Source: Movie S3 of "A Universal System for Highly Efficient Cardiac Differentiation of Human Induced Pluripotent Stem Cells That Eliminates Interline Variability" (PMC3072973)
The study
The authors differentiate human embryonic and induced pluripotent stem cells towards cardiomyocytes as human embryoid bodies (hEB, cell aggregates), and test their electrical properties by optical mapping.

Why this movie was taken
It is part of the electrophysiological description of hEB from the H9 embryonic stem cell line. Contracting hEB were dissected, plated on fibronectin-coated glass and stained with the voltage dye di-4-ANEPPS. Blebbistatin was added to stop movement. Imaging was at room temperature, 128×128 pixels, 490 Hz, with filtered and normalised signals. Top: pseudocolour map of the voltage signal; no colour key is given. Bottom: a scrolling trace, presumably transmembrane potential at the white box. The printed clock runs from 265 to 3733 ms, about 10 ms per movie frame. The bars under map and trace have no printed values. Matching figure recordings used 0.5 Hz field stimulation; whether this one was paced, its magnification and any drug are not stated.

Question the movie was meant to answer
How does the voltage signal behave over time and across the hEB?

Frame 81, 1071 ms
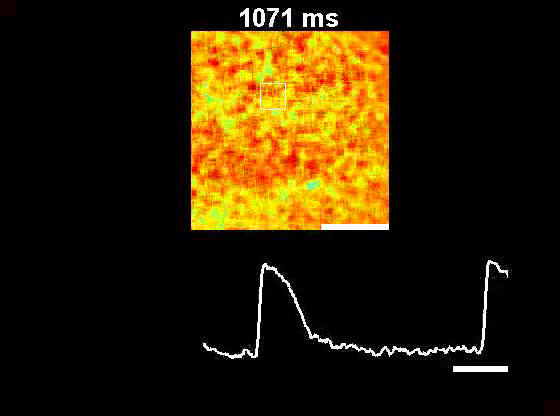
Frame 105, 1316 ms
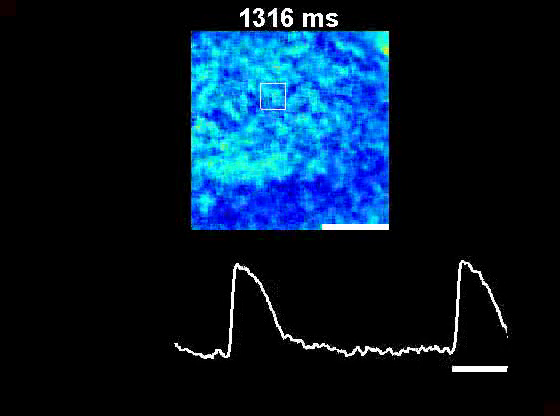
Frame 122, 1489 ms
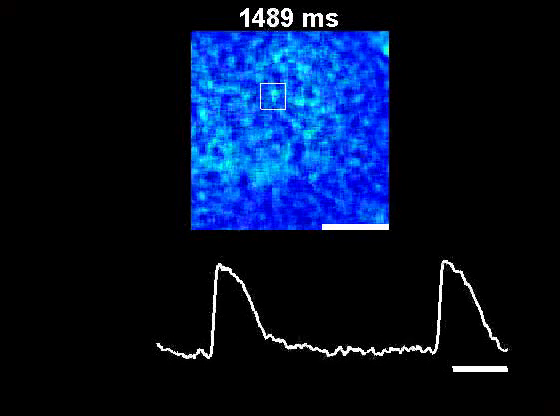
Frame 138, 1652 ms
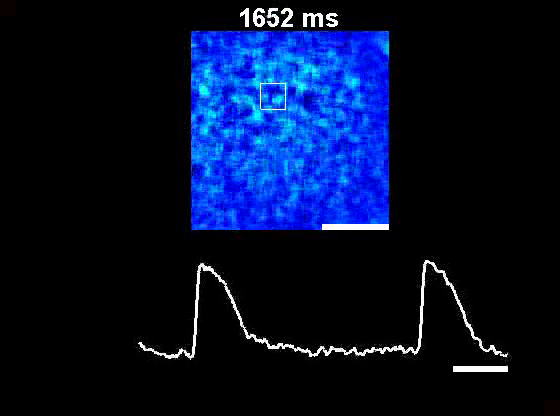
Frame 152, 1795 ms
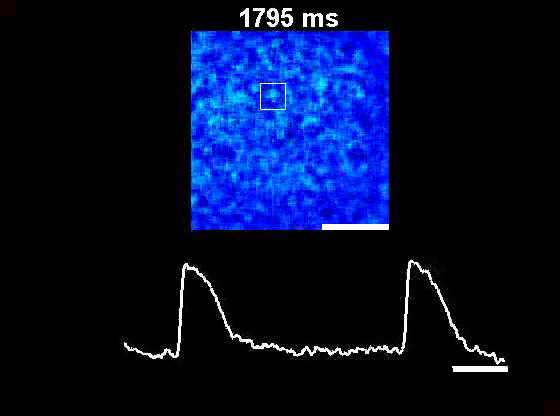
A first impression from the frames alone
The earliest-repolarising band directly abuts the latest-repolarising strip, across a border that stays in place in both beats. Seen in frames: the lower band falls first and the adjacent strip stays most depolarised at 1071-1346 ms and again at 3029-3427 ms, although activation crosses this border smoothly within tens of milliseconds. Established knowledge: gap-junction coupling normally smooths such contrasts, and a steep repolarisation gradient is a possible substrate for block or re-entry. Inference: two cell populations with different K+ or Ca2+ currents may meet across a weakly coupled border, fold or thickness step. Caution: part of the border lies close to the straight video-block edge seen at 745 ms, so its apparent straightness may be partly compression. Its oblique course toward the right and its persistence over many frames argue against compression as the whole cause.

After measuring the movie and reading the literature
A slow-recovering strip near an aggregate's lower edge
In one beating stem-cell aggregate, a narrow strip recovers its resting signal about 40-50 ms later than the band beside it in both recorded beats, but whether this is a true electrical difference or an effect of the nearby tissue edge could not be tested.

In one aggregate, over 2 of 2 beats, recovery from the action potential is uneven. On the left and centre a strip about two bins tall stays depolarised while the tissue just below has almost recovered. All 16 strip bins outlast all 16 lower-band bins in both beats: APD50 400 against 354 ms, then 375 against 338 ms. The right side shows no step, and the largest contrasts of this form lie at this border. The border slopes and mostly repeats to within a few pixels, so it is not the video-block edge. That much is seen.

What it means is untested. Raw fluorescence, motion tracking and a second pacing direction are not available. Part of the first reading does not hold: at APD50 the lower band equals the field above the strip (354 against 360; 338 against 340 ms). It falls first because the wave reaches it earlier and because it lacks a slow tail. The picture is a narrow strip between similar flanks rather than two populations meeting. Smooth activation argues against a poorly coupled seam.

The figures suggest a tissue-edge effect. Movie S3 is captioned H9, but its trace, box, scale bar and wave direction match Fig. 8A, labelled CBiPSC6.2, and my conduction velocity on that scale, 0.97 cm/s, is near the plotted 0.9. Movie S4 likewise matches Fig. 8B. The Fig. 8A phase image has a ragged tissue edge where the border lies on the left, by eye, though not right of centre. Depth mixing or slight movement at such an edge could distort a single-wavelength signal, and a 40 um strip is hard to sustain in coupled tissue.

Two proxy tests went against that idea. Diastolic noise, a stand-in for brightness, falls gradually rather than stepping at the border and barely predicts APD, and the band shows no clear motion-like undershoot. Neither test is decisive. I put an edge effect at about 45% and a true local difference in repolarisation at about 40%. Baseline subtraction cannot easily make the step, and only partly accounts for a similar border in the first frames.

The paper reports low APD variation within aggregates (COV 0.042) and, in the parts read, no border. The nearest work opened, PMC4700458, shows distinct AP regions within single hESC clusters at larger scale and without sharp edge gradients. Only the narrowness and position would be new, in one aggregate. The apparent label conflict between movies and figures matters to anyone re-using these data.

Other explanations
(a) True local repolarisation difference: about 40%. For: 2 of 2 beats; begins at plateau end and reaches 0.15-0.17 of range; regional AP types in hESC clusters are published (PMC4700458); the proxy tests for brightness and motion were negative. Against: narrowness, nearness to the tissue edge, similar APD50 on both flanks.
(b) Residual contraction alone (part of the 45%): about 15%. For: strip-minus-band is near zero or slightly negative after upstroke, peaks about 450-560 ms after activation, gone by about 800 ms. Against: no undershoot; an APD difference gives a similar time course.
(c) Cubic baseline or range normalisation as main cause: about 5%. The change is too fast for a cubic (inference). A simulation partly reproduces the raised start of the record (strip minus band 0.067 against 0.115 observed), so the look-alike border in frames 1-12 is only partly accounted for, and counts against a purely beat-locked reading.
(d) Compression: under 2%; slope, persistence and repeat.
(e) Weakly coupled seam: under 5%; activation is smooth.
Remainder: unknown.

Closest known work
NEAREST: PMC4700458 (passages opened; Zhu, Millrod, Zambidis, Tung 2016). Same: di-4-ANEPPS, 5x5 filter, non-intermingled regions of different APD within single hESC clusters with smooth activation (14 of 32 clusters held two AP groups). Differs: 37 C, 90 bpm; similarity over about 100 um and differences over about a mm; no sharp gradients along edges. Left as new: only the narrowness (~40 um strip, 12-25 um border) and the place near an edge, in 1 aggregate.
PMC3792354 (passages opened): electrotonic APD gradients strongest at pacing site and tissue boundaries; whole hearts and simulation.
PMC7264405 (passages opened): motion artefacts in optical mapping and APD prolongation by blebbistatin; rabbit heart.
PMC6798176 (not opened, abstract opening only): optical upstrokes thought to reflect volume averaging.

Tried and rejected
Brightness step at the border, by diastolic noise: not found, against my edge reading. Motion undershoot in the band: not found. Neither proxy was validated on a known edge or known movement, so they weaken but do not exclude it. Compression edge: rejected. Cubic baseline as cause of the step: disfavoured. Special lower band / two populations: not supported at APD50. First decoding used wrong map bounds, replaced by a check. Figure files were not available to the sandbox, so figure matches are by eye. Source figures were first opened in a check, before an explanation was formed.

